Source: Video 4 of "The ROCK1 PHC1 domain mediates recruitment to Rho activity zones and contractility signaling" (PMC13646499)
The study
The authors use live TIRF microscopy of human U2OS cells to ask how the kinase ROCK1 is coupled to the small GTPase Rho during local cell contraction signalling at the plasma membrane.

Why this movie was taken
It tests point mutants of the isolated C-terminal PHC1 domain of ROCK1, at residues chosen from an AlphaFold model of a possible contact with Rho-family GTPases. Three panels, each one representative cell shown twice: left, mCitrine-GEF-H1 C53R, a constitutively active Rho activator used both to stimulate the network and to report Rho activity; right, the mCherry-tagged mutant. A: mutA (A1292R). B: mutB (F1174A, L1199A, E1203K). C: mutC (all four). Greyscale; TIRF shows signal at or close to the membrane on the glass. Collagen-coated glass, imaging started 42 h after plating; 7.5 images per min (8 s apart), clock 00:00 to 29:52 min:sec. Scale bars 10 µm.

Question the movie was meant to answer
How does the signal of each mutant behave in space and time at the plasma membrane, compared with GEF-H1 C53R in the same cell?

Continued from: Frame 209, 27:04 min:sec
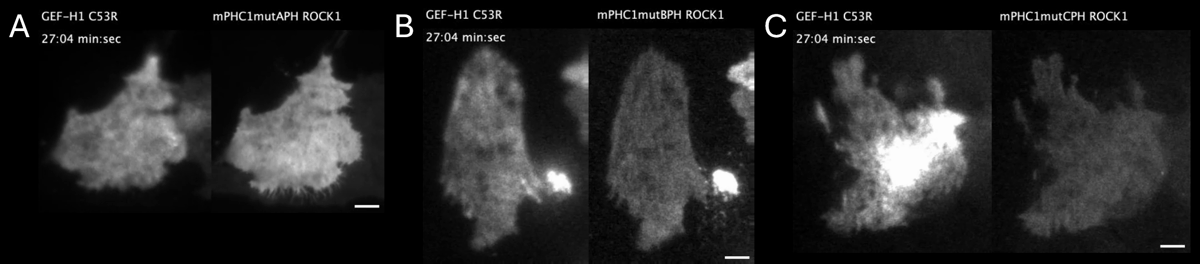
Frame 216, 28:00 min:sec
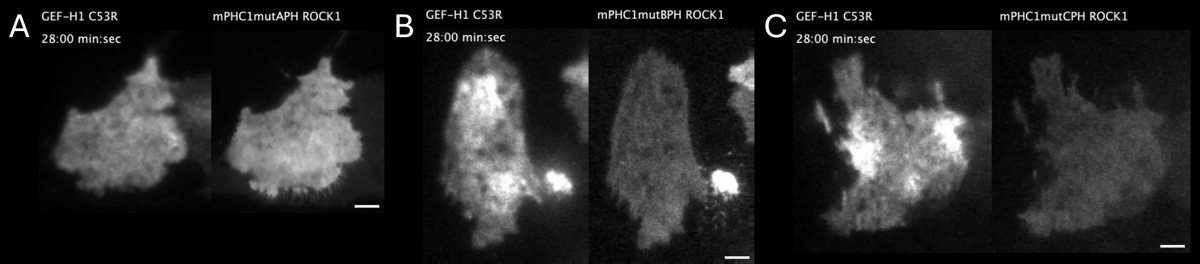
Cell C's wave reverses for the fourth time. From its central island, GEF-H1's front runs back toward the margin, covering roughly 8 µm between 27:04 and 27:20 (about 0.4–0.5 µm/s), and the margin is saturating by 27:36, about two minutes after it last fired. The continuous advance favours the centre re-exciting recovered membrane over local refiring. Inhibition then probably catches up in the middle: the centre breaks up from 27:44, leaving separate margin and lobe-edge patches and a fading central remnant by 28:00.

In cell B, Rho fires at several sites. GEF-H1 ignites at the usual end by 27:20, at a small mid-cell focus on the flank away from the bright neighbour by 27:28, and beside that neighbour by about 27:36, with quiet membrane between them, so they probably started independently. By 28:00 the end patch has spread inward and the mid-cell and neighbour-side sites have joined.

MutC follows neither the returning front nor the central collapse, and mutB neither ignition nor spread. Cell A rests at baseline and gives no test of mutA.

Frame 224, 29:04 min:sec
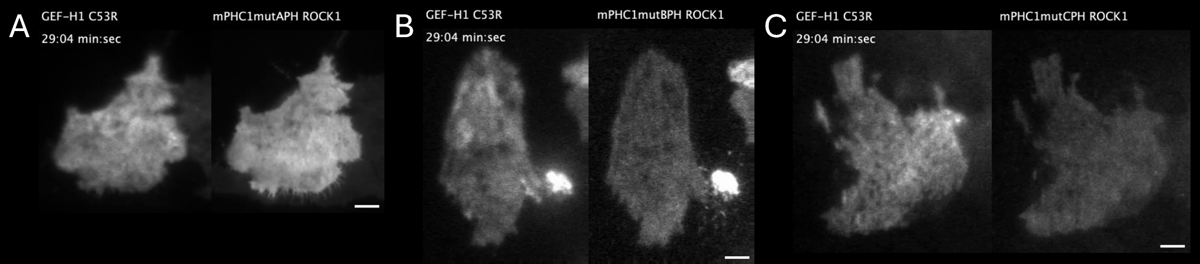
Cell B's Rho pulses merge into one long active zone and then die together. GEF-H1 from the usual end meets the joined mid-cell and neighbour-side activity by 28:08, first along the flank away from the neighbour, so by 28:16 active membrane runs without a break through most of the cell. The mid-cell strip between the two bright areas still looks dim, but it holds less GEF-H1 even at rest and nearly doubles here, so it conducts the activity rather than blocking it. Behind the front, the tip end dims and the neighbour-side pulse has largely faded by 28:40; the remainder retreats to an island on each flank and is nearly gone by 29:04. Inhibition has probably closed in from both ends, with no recovered membrane left to invade.

In cell C, margin and lobe-edge patches collapse by about 28:24, soon after the reversal, as in the earlier cycles. By 29:04 the margin and far end are at rest and no new wave has started.

MutB follows neither the merger nor its collapse, and mutC ignores its shutdown. Cell A is only beginning to rise from baseline, too little to test mutA.

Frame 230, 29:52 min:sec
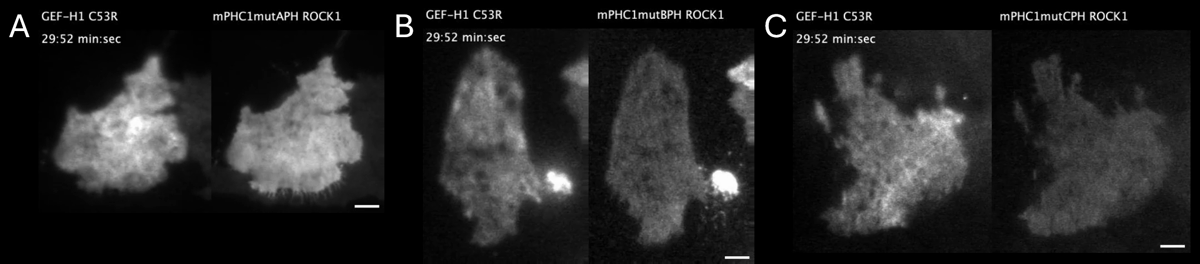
Rho begins a sixth central pulse in cell A. GEF-H1 starts to climb around 29:04 in the part of the centre nearest the base of the cell's narrow extension, spreads through the central membrane and is about half above rest and still rising at 29:52, while the outline holds steady. The spread fits local Rho–GEF-H1 feedback recruiting neighbouring membrane, and the timing keeps the rhythm of five to six minutes. MutA rises by about 2% or less, so this last rise again argues that A1292R alone disrupts detectable recruitment to active Rho.

In cell C, the margin stays quiet. GEF-H1 instead begins to rise weakly from about 29:36 in the membrane between far end and centre, where the pulses of 18:00 and 22:00 also began; this is over three minutes after that end was last active, time enough for inhibition to wear off. MutC stays even. Cell B is nearly quiet, with only faint flank enrichment, and offers no new test of mutB.

Across the movie, all three mutants reach the imaged zone but none visibly follows GEF-H1, supporting a role for the predicted surface in coupling PHC1 to active Rho. There is no wild-type PHC1 in this movie for comparison, and direct binding is not tested.

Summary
These cells run an excitable contraction-signalling network. From other work, active Rho recruits GEF-H1, which activates more Rho, and slower, myosin-linked inhibition of GEF-H1 ends each episode (PMC7710677). GEF-H1 C53R shows repeated pulses and waves at the adherent membrane. In cell C, fronts cross the cell at roughly 0.4–0.75 µm/s, membrane behind them dims, and the margin refires every two to three and a half minutes. After near-quiet from 20:32 to 21:36, a strong pulse fills margin and centre by 22:48, then sweeps into the lobe by 23:20. Cell B's pulses start at its end, its flanks or beside its neighbour, and often join (08:32, 12:08, 28:08); a long-range wave runs at 21:20–23:28. Cell A behaves differently: its centre pulses as a slow rhythm, peaking near 01:28, 07:04, 12:48, 18:40 and 24:16 and rising again at 29:52. Outlines change little within a pulse, so altered adhesion cannot explain these changes. Contraction and inhibition were not measured.

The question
The movie answers this for all three mutants: each keeps a diffuse, nearly constant signal while GEF-H1 pulses and travels in the same cell. MutC stays even beneath cell C's saturating waves (22:48–23:36, 27:20). MutB ignores cell B's waves (08:40, 22:48–23:36). MutA stays within a few percent through five complete pulses in which central GEF-H1 rises by about 50–80%. In the study's companion movie of unmutated mPHC1, the domain follows GEF-H1 closely in space and time (correlation about 0.9, rising about 18% where GEF-H1 rises 50%); measured the same way, these mutants correlate at about 0.2 or less and rise under 3%. A small positive remainder in mutB and mutC could be weak recruitment or signal crosstalk. This fits the predicted surface coupling PHC1 to active Rho. One cell per mutant and no binding or folding test limit the conclusion.

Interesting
1. Cell C's waves reach the centre, then return to the margin (about 10:08, 14:40, 19:44, 27:20). Central activity may outlast the margin's refractory period and re-excite it. Reversal is well supported, its cause moderately. Brief optogenetic Rho activation at the centre could test this.

2. Cell A's centre oscillates almost in unison about every 5.7 minutes, while cell C carries faster waves. The rhythm is well supported. Modelling and experiments elsewhere tie oscillation and pulse size to GEF-H1 concentration (PMC7710677), so expression level may explain the difference; that is a guess. Measuring period against GEF-H1 level in many cells would test it.

3. MutA in cell A's centre rises about 5% on average, but roughly a minute and a half after each GEF-H1 peak. Unmutated mPHC1 shows no such delay, so this is probably not Rho binding; contraction bringing more cytoplasm close to the glass could produce it. The delay recurs in each pulse, but the change is small and its cause a guess. Imaging mutA with myosin and an inert volume marker would test it.

